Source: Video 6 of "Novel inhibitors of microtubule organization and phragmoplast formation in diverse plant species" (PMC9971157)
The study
The authors screen compounds for effects on cell division in Arabidopsis zygotes, then examine selected ones in tobacco BY-2 cultured cells and other plants. One is PP2, known in animals as a Src kinase inhibitor.

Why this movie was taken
It follows the kinesin PAKRP1 in living BY-2 cells with and without PP2. The cells transiently express Arabidopsis PAKRP1 fused to mClover (green fluorescent protein) in its unmodified form, called "Ser", the reference for versions with altered serines. They also carry red markers for microtubules (mScarlet-i-tubulin) and chromatin (histone H2B-mCherry), detected together in one channel. Magenta is probably this red channel and green probably PAKRP1; the text does not state the display colours. Two-photon images, single plane, every 5 min; clock in h:min from the start of observation. PP2 was added just before imaging (10 µM is the stated standard dose). Scale bar 10 µm. The file opens with a "Control cell" card; control and PP2 cells probably play one after the other, each with its own clock.

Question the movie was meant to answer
Where is PAKRP1 as a cell divides, and do its location and the microtubule arrays differ with PP2?

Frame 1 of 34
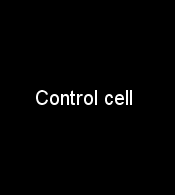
A tobacco BY-2 cell divides by building a new wall from the inside out. Its spindle first separates the chromosomes; microtubules between the daughter nuclei then form the phragmoplast, two opposed sets whose plus ends meet or lie close at a midzone. Vesicles carried there fuse into the cell plate, and the array grows outward at its edge, while microtubules behind it disassemble, until the plate reaches the parental wall. PAKRP1, a plant kinesin-12, is known from other work to gather near those plus ends at the midzone, where kinesin-12s help keep the two halves of the array organised and apart.

Here tubulin and H2B together report the microtubule arrays and chromosomes, and PAKRP1-mClover reports where the motor sits. The unmodified "Ser" form keeps its native serines, so the comparison with altered versions suggests that the authors suspect phosphorylation controls it. PP2 inhibits Src kinases in animals; plants lack clear Src orthologues, so any effect would probably act through another target.

No cell is visible yet: the opening card only announces the untreated control, so its division stage and PAKRP1's location remain unknown. This cell will set the normal sequence and timing against which the PP2 cell can be judged.

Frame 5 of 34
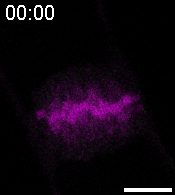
The control cell starts its clock in mitosis, at or close to metaphase: its chromosomes are gathered at the spindle equator, before sister chromatids separate. H2B and tubulin share one channel, but the dense, ragged band about 20 µm across is best read as chromosomes with arms projecting from the plate, and the fainter haze on both sides as spindle microtubules. An early phragmoplast is unlikely, because no daughter chromatin masses flank the band. Its uneven edge could mean that some chromosomes are still aligning, though one optical plane cannot settle this.

PAKRP1 is present but unlocalised: a weak, nearly even signal fills the spindle and the surrounding cytoplasm, with no line at the equator. This fits a motor that has not yet concentrated on microtubules, probably because the antiparallel midzone it favours has not formed, or because its phosphorylation state holds it off. Weak expression could also hide local binding; a midzone line appearing after anaphase would argue against that.

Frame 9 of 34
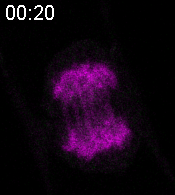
The control cell has passed from metaphase into late anaphase, splitting its chromosomes into two daughter sets. The plate stays together for the first 10 minutes and becomes somewhat tighter, consistent with the last chromosomes aligning. At 0:15 it loosens and begins to part, and by 0:20 the two sets lie about 12 µm apart. This switch-like onset is what abrupt loss of sister cohesion would produce, known from other work to follow APC/C activation and separase cleavage of cohesin. Each set is also narrower than the plate was, as expected when kinetochore fibres draw chromatids toward focused poles.

Faint strands now span the gap between the sets, probably interzonal spindle microtubules from which the phragmoplast can form. PAKRP1 has left its even distribution: it is about twice as strong over the interzone as in the cytoplasm, highest beside the inner face of each chromosome set and lower midway, so there is no midzone line yet. The motor therefore probably binds along interzonal microtubules before it concentrates at the middle, a step that may await a more ordered plus-end overlap or falling mitotic kinase activity.

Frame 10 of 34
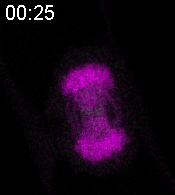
The control cell is turning its interzone into an early phragmoplast. Tubulin now fills the space between the daughter chromosome sets much more densely, as two halves that reach inward from each set and leave a weaker band midway. This fits new microtubules being nucleated and bundled with their plus ends toward the middle, though the frames do not show polarity.

PAKRP1 is recruited along with the microtubules. Its level over the interzone roughly doubles, to three to four times the cytoplasmic level, and a short, uneven bar stands out in the weaker band midway. The two flanking shoulders of 0:20 have thus filled in and gained a central peak, as expected if a plus-end-directed motor binds along the interzonal microtubules and collects where their plus ends meet. Recruitment of new motor directly at the middle would look the same at 5-minute sampling, and falling mitotic kinase activity could release it at this time.

The chromosome sets move only slightly farther apart while becoming narrower, smoother and denser. Most poleward travel is therefore over, and the chromatids are probably clustering before nuclear envelopes re-form, as in telophase.

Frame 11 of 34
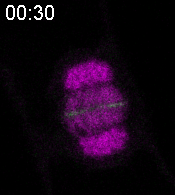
The control cell now has an organised phragmoplast, and PAKRP1 has condensed on its midzone. Within 5 minutes the uneven central bundle has filled out into a broad barrel, about as wide as the chromosome sets or slightly wider, probably through new microtubule nucleation and bundling among the sparse flanking strands. Darker gaps now separate the barrel from both chromatin masses, so the array no longer looks like a spindle remnant attached to them.

PAKRP1 forms a thin line across the whole barrel, midway between the daughter sets. The short bar of 0:25 has widened with the array and become much brighter, which shows that low expression did not explain the missing line before anaphase. Such tight confinement fits binding near plus ends brought into register; in Arabidopsis, holding PAKRP1 at the midzone needs the cross-linker MAP65-3 (PMC6747500). A change in the motor's phosphorylation may contribute, in either direction.

The line is about twice as strong toward both outer ends as in the centre, although tubulin there is just as dense. PAKRP1 may favour the younger, growing margin, or may already be leaving the centre as cell plate assembly begins there; the plate itself is unlabelled.

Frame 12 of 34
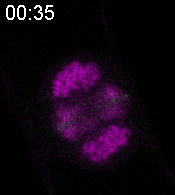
The control cell's phragmoplast has begun turning from a solid barrel into a hollow, outward-growing array. Tubulin has thinned in the centre and now persists mainly as two masses toward the sides, which in one optical plane is how a ring of microtubules would appear. Their outer edges lie about 16 µm apart, against 13 µm for the barrel, so central loss accompanies growth at the margin. Probably, microtubules depolymerise where the young cell plate is consolidating while new ones are nucleated at the edge, carrying vesicle delivery outward.

PAKRP1 keeps its midzone line but at roughly half its earlier peak, and the line is now graded: strongest within the two side masses, and about half as strong between them, where tubulin is also reduced. The centre therefore loses motor and microtubules together rather than being cleared of PAKRP1 first. The daughter chromosome sets and phragmoplast have also rotated together by roughly 15°, so some tilt out of the optical plane could add to the dimming and to the broader look of the line in one mass.

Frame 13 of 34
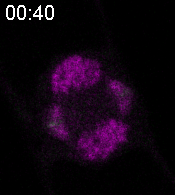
The control cell's phragmoplast is now clearly hollow, its centre emptying faster than its margin grows. The tubulin left midway between the daughter nuclei at 0:35 has fallen to a faint haze, and each side mass has narrowed to a slim band, while the span between their outer edges has increased by only about 15%. Central microtubules therefore probably disassemble rather than slide outward, with nucleation sustaining the leading edge. In other work, MAP65 phosphorylation by a MAP kinase cascade promotes this turnover (PMC6747500).

PAKRP1's central line is gone, falling nearly to the level of the haze, and the motor stays with the surviving microtubules as a small patch midway along each band. Both patches lie toward the outer edge of their band, where the youngest plus ends should be, and one is about twice as strong as the other. Any motor released centrally may rebind at the margin, though recycling cannot be seen here.

The daughter chromatin masses become thicker, rounder, paler and mottled with little further separation, consistent with decondensation as nuclei re-form.

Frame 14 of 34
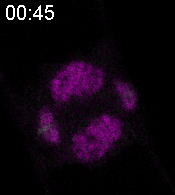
The control cell's phragmoplast has moved from hollowing out to travelling outward. The span between the outer edges of its two microtubule bands grows by about another 15% in 5 minutes. Their inner edges retreat by a similar distance, so each band keeps roughly its width while the haze between the nuclei fades further. Loss at the rear now roughly matches growth at the front, as expected if new microtubules form at the leading edge while older ones depolymerise behind it.

PAKRP1 moves with the bands as a faint midzone patch in each, on the outer side of the clearer one and with no line left behind. It therefore marks the active array rather than the whole presumed cell plate.

The daughter nuclei have also drawn closer by roughly 15% and keep their rounded, mottled form. With the central microtubules gone, little may be holding them apart, or cytoskeletal forces may pull them toward the plate; tilt out of the optical plane could exaggerate the approach.

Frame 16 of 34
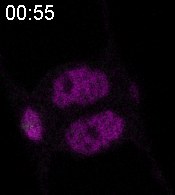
The control cell is now finishing its phragmoplast unevenly. One side stops advancing, thins by 0:50 and is nearly gone at 0:55, while the other keeps its microtubules and moves outward, accounting for almost all the gain in span. By 0:50 the fading side lies against the parental side wall, where arrival of the plate is known to end microtubule renewal, so this margin has probably finished. An off-centre phragmoplast would reach one wall first, though drift out of the optical plane could also dim that side.

PAKRP1 follows this split: its patch shrinks and disappears with the fading microtubules but persists midway along the surviving band, as strong as before at 0:50 and somewhat weaker at 0:55. The motor's midzone position therefore seems to depend on an active array rather than on the plate left behind. Meanwhile a diffuse PAKRP1 signal rises inside the daughter nuclei, above the cytoplasm around them, so some motor is probably imported as envelopes re-form.

The daughter nuclei draw about another 20% closer, making tilt alone a less likely explanation. Their chromatin becomes smoother around growing dark cavities, probably re-forming nucleoli, which exclude H2B.

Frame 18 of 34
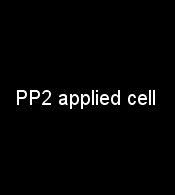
The control cell has almost finished cytokinesis when its record ends at 1:00. Its last tubulin band moves a little farther outward, up to the parental wall, but its inner edge catches up faster, leaving the band roughly a quarter narrower and shorter. Loss at the rear now outpaces growth at the front, as expected when the plate edge arrives and microtubule renewal fails. The trace on the opposite side has gone, supporting earlier completion there, though fusion with the wall cannot be seen.

PAKRP1 fades to about half its 0:55 strength midway along the shrinking band, so it probably leaves with its microtubules. It also fills both daughter nuclei, now at about twice the cytoplasmic level, so motor no longer held at the midzone probably enters the re-formed nuclei. The nuclei stop approaching, move slightly apart, and keep their presumed nucleoli.

The card now introduces the PP2 cell, with no biology shown yet. The control sets the comparison: PAKRP1 on the interzone within 5 minutes and in a midzone line within about 15 minutes of chromosome separation, hollowing of the array over the next 5 to 10, and near-completion about 45 minutes after separation began.

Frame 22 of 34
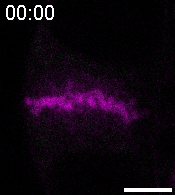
The PP2-treated cell begins its clock at or close to metaphase, the same stage as the control, so the two can be compared from anaphase onward. Its chromosomes form one continuous ragged band across the spindle equator, about 24 µm long, with fainter haze on both sides that is probably spindle microtubules and no separated daughter sets. Because PP2 was added just before imaging, the cell probably built this spindle and gathered its chromosomes largely without the drug.

The plate bows toward one pole at one end and is slightly longer than the control's. Incomplete alignment, a tilted spindle or ordinary variation between cells could explain this, so one time point cannot assign it to PP2.

PAKRP1 is spread evenly through spindle and cytoplasm with no equatorial line, as in the control before anaphase. This diffuse pool is a little more than half as strong as the control's at the same stage, so the cell does express the motor, though less of it if the two were imaged alike. The lack of a line here is not a drug effect; the test is whether PAKRP1 concentrates once an interzone forms.

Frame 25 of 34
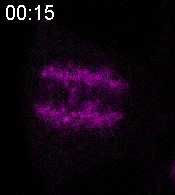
The PP2-treated cell has entered anaphase, so in this cell the drug blocks neither the release of sister chromatids nor their movement toward the poles. The plate stays a single bowed band through 0:05, becomes thicker and looser at 0:10, and by 0:15 has split into two nearly parallel sets about 8 µm apart. The control took the same steps about 5 minutes later on its clock, a lag that could simply reflect where each cell was in metaphase. The bend did not stop a broadly even split, so it was probably tilt or normal variation rather than a serious alignment failure.

Each set is also narrower than the plate was, as kinetochore fibres shortening toward focused poles would produce. A faint strand and a bulge from one set extend into the gap; they could be interzonal microtubule bundles or trailing chromosome arms, since tubulin and H2B share a channel.

PAKRP1 is still spread evenly, no stronger in the gap than in the cytoplasm. The control had already gathered it over the interzone in its first frame with separated sets, but those sets were farther apart, so this cell may simply be at an earlier moment and the response to PP2 remains open.

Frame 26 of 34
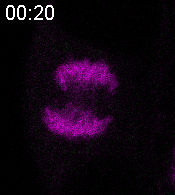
The PP2-treated cell carries its chromosomes on through anaphase but shows no dense microtubule array between them. The two sets move about a third farther apart, to roughly 10 µm, while each becomes about a quarter narrower, denser and crescent-shaped, with its ends trailing toward the equator. Kinetochore fibres converging on each pole would produce this shape, with outer chromosomes and their arms lagging. PP2 has therefore not stopped chromosome movement here. The earlier strand is not seen in this plane, and a faint haze remains between the inner faces.

That haze is about twice as bright as the cytoplasm and is probably sparse interzonal microtubules. About 10 minutes after its plate loosened, the control had filled this space with tubulin and held PAKRP1 there at three to four times the cytoplasmic level, with a bar midway. Here PAKRP1 is only slightly stronger over the haze than in the cytoplasm and forms no line. Phragmoplast assembly may be lagging, but a delay this close to the sampling interval could be ordinary variation.

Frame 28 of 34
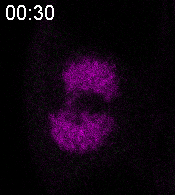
The PP2-treated cell is leaving mitosis without a recognisable phragmoplast. Its chromosome sets lie 10–11 µm apart but change from crescents into rounder masses, roughly 30% thicker, paler and mottled by 0:30, consistent with decondensation and nuclear re-formation. This comes about 20 minutes after the plate loosened, no later than in the control, so slow mitotic exit cannot easily explain the missing array. By this stage the control had built a broad barrel and begun to hollow it; here the gap stays mostly dark. One strand joins the masses along one side at 0:25 and weakens into a haze by 0:30; it could be a microtubule bundle or trailing chromatin.

PP2 may impair microtubule nucleation in the interzone, or let a young array collapse. Another PP2-treated BY-2 cell of this study, imaged every 30 seconds, does build a dense interzonal bundle that shrinks to an off-centre remnant within about 14 minutes of anaphase onset, which favours collapse; 5-minute sampling in one plane could miss such an array.

PAKRP1 forms no midzone line. Low expression is an unlikely reason, because the control's line at half strength would stand out clearly here. It may lack suitable microtubules to bind, or PP2 may block its recruitment.

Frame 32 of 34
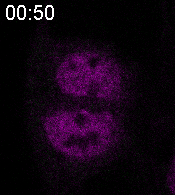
The PP2-treated cell completes nuclear re-formation while cytokinesis does not visibly start. From 0:30 to 0:50 both daughter nuclei widen by roughly 15–20%, and their chromatin becomes paler and more even, consistent with decondensation and nuclear import, though bleaching may add to the dimming. Dark cavities are clear from 0:35 and enlarge, probably nucleoli rebuilding. The gap narrows because the nuclei swell; their centres do not approach, unlike the control's.

Tubulin forms no barrel or outward-moving bands. The haze left by the strand persists on one side until about 0:35–0:40, then disperses, which suits weak microtubules better than a chromatin bridge. About 40 minutes after its plate loosened, the control still had a phragmoplast at one margin, so simple delay now seems unlikely.

PAKRP1 never forms a line or patch between the nuclei; at most it is slightly and diffusely stronger over the fading haze. Inside the nuclei it rises from below the cytoplasmic level to match it, so the fusion protein is present and beginning to enter them. Since mitotic exit proceeds, PP2 probably hits phragmoplast assembly or upkeep more specifically, but whether failed PAKRP1 recruitment is cause or consequence remains open. A binucleate cell could result, although the plate is unlabelled.

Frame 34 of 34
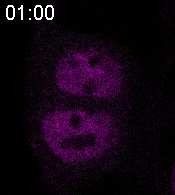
The PP2-treated cell ends its record as two re-formed nuclei with no visible phragmoplast between them, 50 minutes after its plate loosened. The gap stays open and dark, without late tubulin bands or a PAKRP1 line, so a delayed start to cytokinesis is not seen within the time the control needed to nearly finish.

The nuclei continue interphase-like remodelling. In one, the two-lobed cavity that excludes H2B smooths into a single elongated one, probably nucleoli fusing as they rebuild, though a shift in optical plane could also join them. That nucleus also lengthens by roughly 10%, consistent with continued import and decondensation. PAKRP1 inside the nuclei is only slightly above the cytoplasm, whereas the control's nuclei ended at about twice that level; the reason is unclear.

Together the cells suggest that PP2 spares anaphase and nuclear re-formation but disrupts phragmoplast assembly or upkeep, with PAKRP1 failing to concentrate. The motor is expressed, at a level where a control-like line should show, so its absence from the gap is unlikely to be a detection problem. With one cell per condition, the movie cannot say whether PP2 acts on PAKRP1, perhaps through phosphorylation, or on the microtubules it needs. Whether the cell remains binucleate is also unseen.

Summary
A plant cell divides by turning the interzone between its separated chromosomes into a phragmoplast, which travels outward as central microtubules are lost; vesicle delivery there is known to build the cell plate. The control cell left metaphase at about 0:15. PAKRP1 gathered over its interzone by 0:20, formed a short midline bar as tubulin thickened at 0:25, and became a thin line across the barrel by 0:30. The array hollowed at 0:35–0:40: the central line dimmed with the microtubules, then vanished, and PAKRP1 followed the surviving bands outward. One side was nearly gone at 0:55, and the other was shrinking at 1:00, with diffuse PAKRP1 now in the re-formed nuclei.

The PP2 cell also began near metaphase and had separated its chromosomes by 0:15. Its chromatin was decondensing by 0:30, and presumed nucleoli enlarged from 0:35. Only a strand and haze occupied the gap before dispersing by about 0:40. No phragmoplast or PAKRP1 line appeared by 1:00. Mitotic exit thus proceeded without visible cytokinesis, probably because the phragmoplast failed to assemble or to last.

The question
Largely answered for these two cells. In the control, PAKRP1 is diffuse at metaphase, spreads over the interzone in late anaphase (frame 9), lines the phragmoplast midzone at 0:30 (frame 11), then persists only midway along active microtubule bands (frames 13–17). With PP2, chromosomes separate (frame 25), but neither an organised phragmoplast nor a PAKRP1 line follows (frames 26–34), so both location and arrays differ. Low expression does not explain this: the diffuse pool is a little over half the control's, and a control line at half strength would be plain.

The movie does not show cause. PAKRP1 may have had no midzone to bind, or its failed recruitment may have destabilised the array. Other PP2-treated BY-2 cells of this study, imaged every 30 seconds, build a dense interzonal array that then fades without a line of PAKRP1 or its relative PAKRP1L, so microtubules alone do not suffice to concentrate these motors. In Arabidopsis, PAKRP1 needs MAP65-3 to stay at the midzone, and microspores lacking both motors fail to organise a bipolar phragmoplast (PMC6747500), so either order is plausible. One cell per condition, 5-minute sampling and a single optical plane limit generality.

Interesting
1. PAKRP1's first full line is about twice as strong at both outer ends while tubulin still fills the centre (frame 11). The motor may begin to leave before microtubules disassemble, or prefer newer overlaps. Confidence is low to moderate; faster volumetric imaging with a plate dye and photobleaching recovery would test this.

2. The daughter nuclei approach each other in the control after hollowing, from about 15 to 10 µm (frames 13–16), but with PP2 their centres drift from about 10 to 12 µm. The PP2 chromosome sets also separated less at first, to about 10 µm against at least 12 µm. Interzonal microtubules may aid separation, and cytokinesis may later reposition nuclei. Confidence is low with two cells; track many cells in 3D and cut the interzone by laser.

3. The control phragmoplast finishes on one side first, where its band lies against the parental wall, and PAKRP1 vanishes there while it persists opposite (frame 16). Local cortical arrival may end microtubule renewal. Confidence is moderate, since focus drift could contribute; 3D imaging with plasma-membrane and plate markers would test it.

4. PAKRP1 fills the control nuclei to about twice the cytoplasmic level by 1:00, but with PP2 barely exceeds the cytoplasm. Release from the midzone may feed import, or PP2 may affect it. Confidence is low; photoconverting midzone PAKRP1 would show where it goes.

